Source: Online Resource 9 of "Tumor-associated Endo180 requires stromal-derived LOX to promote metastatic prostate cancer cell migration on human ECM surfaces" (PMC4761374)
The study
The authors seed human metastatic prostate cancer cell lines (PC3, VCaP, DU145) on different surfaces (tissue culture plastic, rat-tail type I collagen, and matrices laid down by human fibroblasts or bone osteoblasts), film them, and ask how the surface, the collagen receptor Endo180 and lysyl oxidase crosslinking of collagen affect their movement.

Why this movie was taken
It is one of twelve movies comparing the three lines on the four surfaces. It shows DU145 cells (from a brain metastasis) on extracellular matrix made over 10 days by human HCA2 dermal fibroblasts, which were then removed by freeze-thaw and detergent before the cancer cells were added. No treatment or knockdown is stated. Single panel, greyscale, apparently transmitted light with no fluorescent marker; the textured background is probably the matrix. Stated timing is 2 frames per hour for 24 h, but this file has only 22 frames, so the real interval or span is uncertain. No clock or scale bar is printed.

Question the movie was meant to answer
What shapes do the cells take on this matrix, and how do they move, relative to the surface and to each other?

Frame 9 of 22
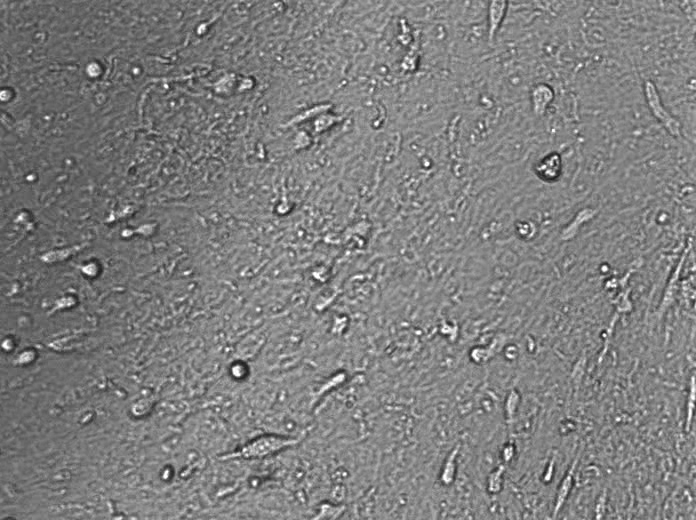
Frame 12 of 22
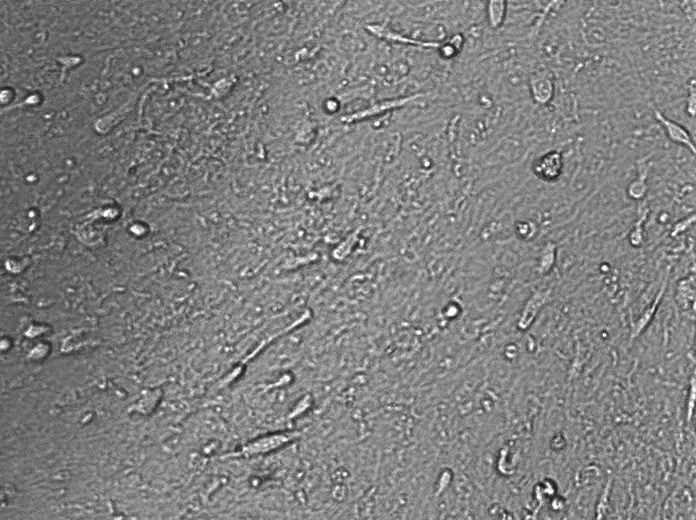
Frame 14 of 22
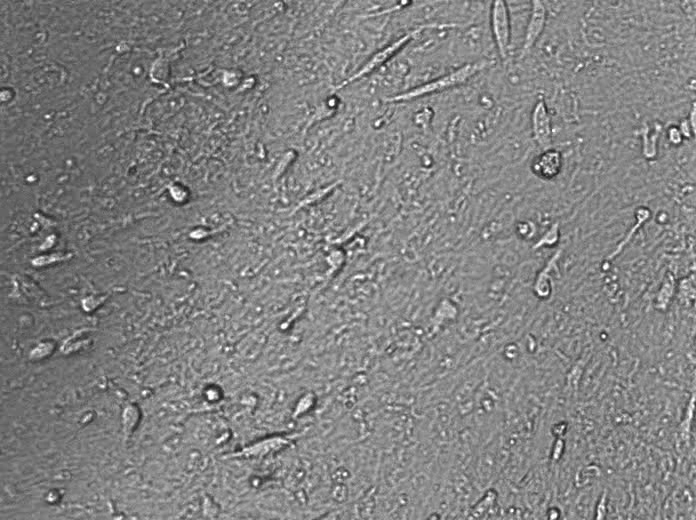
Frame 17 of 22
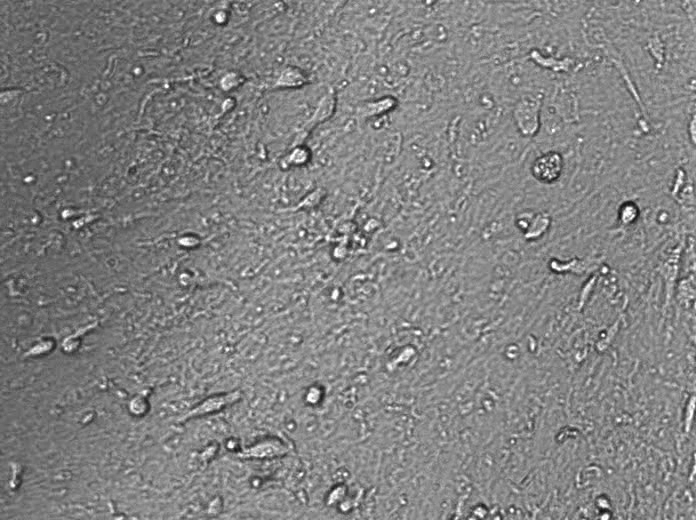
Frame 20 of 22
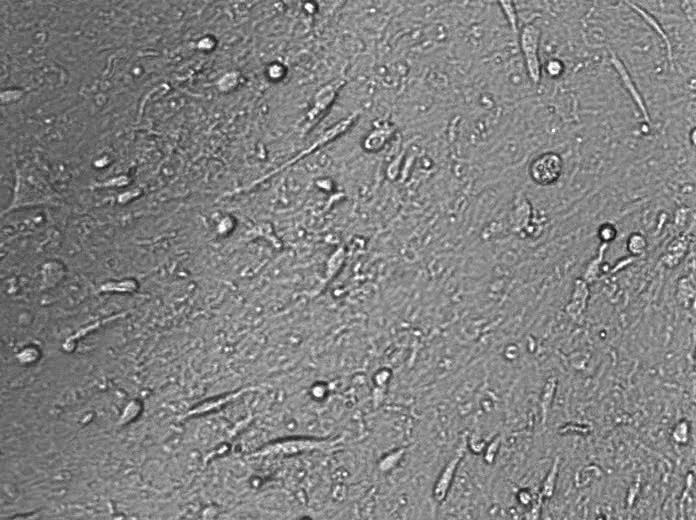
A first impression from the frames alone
The cell axis turns past vertical, so the guiding field bends further than the left-centre-right averages show. Seen: the elongated cells at the upper right lean from upper left to lower right, for example in frames 8, 9, 12 and especially 16-20, whereas cells at left and centre lean the other way. The summary's average of 72 degrees at right blends this corner with the steep lower-right cells. Established knowledge: aligned fibroblast layers form curved orientation domains and point defects. Inference: the cancer cells may be reading out a bend, or the flank of a defect, left in the matrix by the departed fibroblasts. The defect core is not visible.

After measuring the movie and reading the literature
Corner cancer cells tilt across the visible matrix
Three of five long prostate cancer cells measured in one corner lean past vertical, but the visible grain of the fibroblast-made matrix there is near horizontal, so these three lie across it and do not show that the matrix bends further the same way.

Two tests that would settle the cause are missing: staining of the matrix through depth in this patch, which this file cannot give, and a scan of how often a patch this size holds crossing cells by chance, which was not run.

DU145 cells on matrix left by fibroblasts lie along smoothly changing directions, near 15-40 degrees at left and centre and 72-86 at lower right. Three of three other fibroblast-matrix movies opened, with other lines, also show curved order; DU145 on plastic shows almost none and on osteoblast matrix little. Tumour cells following aligned matrix from removed fibroblasts is known, as is curved matrix that acts as memory for later cells.

The first reader saw upper-right cells tilting past vertical and proposed that the guiding field bends further there. The tilt is real but rests on three of five long cells, at 109-126 degrees. One is followed from about frame 3 to 12, one stays attached to a spot in frames 16-20, and one crosses at about frames 19-21. The other two were close to horizontal, at 164 and 8-15 degrees.

With moving cells removed by a time median, the corner's static grain is near horizontal in both halves of the movie and in odd and even frames. Up the right side it turns 83, 81, 48, 21, 6 degrees, away from the tilted cells. The grain shares the stage drift, is not common to the movies, and is about ten times stronger than on plastic. Elsewhere 90 of 104 tracks lie within 45 degrees of the grain, median 14.

Several results weaken this. Corner coherence is low and its contrast is below that of the field centre; the coarse 20-40 pixel band points to 119 degrees, though weakly. Plastic also gave track agreement, 0.48 against 0.57 here, so that statistic alone proves little. The corner excess, 3 of 5 against 14 of 104, has p=0.03 after choosing the corner by eye.

So what is seen is that three cells cross the visible grain; the reader's inference of a further bend is not supported. The cause is untested. I infer a few persistent cells on weak guidance; a hidden crossed layer remains possible, as crisscross layering is known in cell sheets. No defect was found in the static grain.

The searched text and the opened figures 1, 2, 3 and 5 of the source paper do not measure direction; figures 4, 6 and S1 were judged by caption. This is a modest local exception to known contact guidance.

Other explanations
(1) Hidden crossed layer: the matrix holds a second direction that the three cells follow and brightfield does not show. For: shared 109-126 axis in 3 of 5 cells; the 119 deg coarse band; crisscross layering at ECM-rich stationary defects is documented. Against: 2 of 5 cells follow the horizontal grain; the coarse band is weak; embryonic skin fibroblasts are cited as layering in parallel. Untested without staining. About 25%. (2) The reader's view, one guiding field bending past vertical. For: cell tiles go from 72-86 low on the right to 101-142 at the top, although the tile between is 56; brightfield may miss thin collagen. Against: the measured grain turns the other way and 2 of 5 cells follow it. About 15%. (3) Flank of a half-integer defect, overlapping 1 and 2: a winding-number scan of the static texture found none at three smoothing scales; too few cells to test it in the cells. About 5%. (4) Artefact. Cell tilt: excluded, outlines are plain. Horizontal texture: angles near 0 with low coherence warrant caution, but drift, contrast and cross-movie correlation speak against it. About 5%.

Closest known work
Nearest: PMC3141768 (opened): pancreatic cancer cells on decellularised fibroblast matrix invade along parallel fibres. Same: guidance by matrix from removed fibroblasts. Left as new: only that 3 of 5 cells in one patch lie across the visible grain. PMC10647173 (opened): MDA-MB-231 cells show oriented displacement on aligned, EDA-fibronectin fibroblast matrices; no local bends mapped. PMC6816557 (opened): fibroblasts reseeded on aligned matrix persist, curved swirl-like matrix acts as memory, and non-aligning fibroblasts on aligned matrix lost order by day 3; fibroblasts, days not hours. PMC10019763 (opened): perpendicular bilayers at stationary ECM-rich defects of living myoblast sheets; closest to the hidden-layer rival. PMC4321168 (opened): cancer cells in co-culture follow stretched prostatic fibroblasts. PMC8337086 (abstract only): defects in living mesothelium and ovarian cancer clearance.

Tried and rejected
Plain threshold segmentation missed pale corner spindles in frame 20, so energy-weighted angles, a lower threshold and hand-digitised ends were used. Corner auto-tracks rejected (merged cells, border-cut blobs). Agreement of tracks with the median texture is not specific: plastic gave cos2 0.48 with 25 tracks, close to 0.57 here, and the VCaP movie only 0.24. Slow cells and a scratch leaking into the median are the likely reason (inferred); such a leak favours agreement and cannot create the corner mismatch. Fixed camera or codec pattern as source of the grain: not supported. Defect in static texture: sought, none found. The tail of a check's printout was cut off, so no tile statistic is claimed for the two DU145 controls. Not run: a chance scan over equal-sized patches.

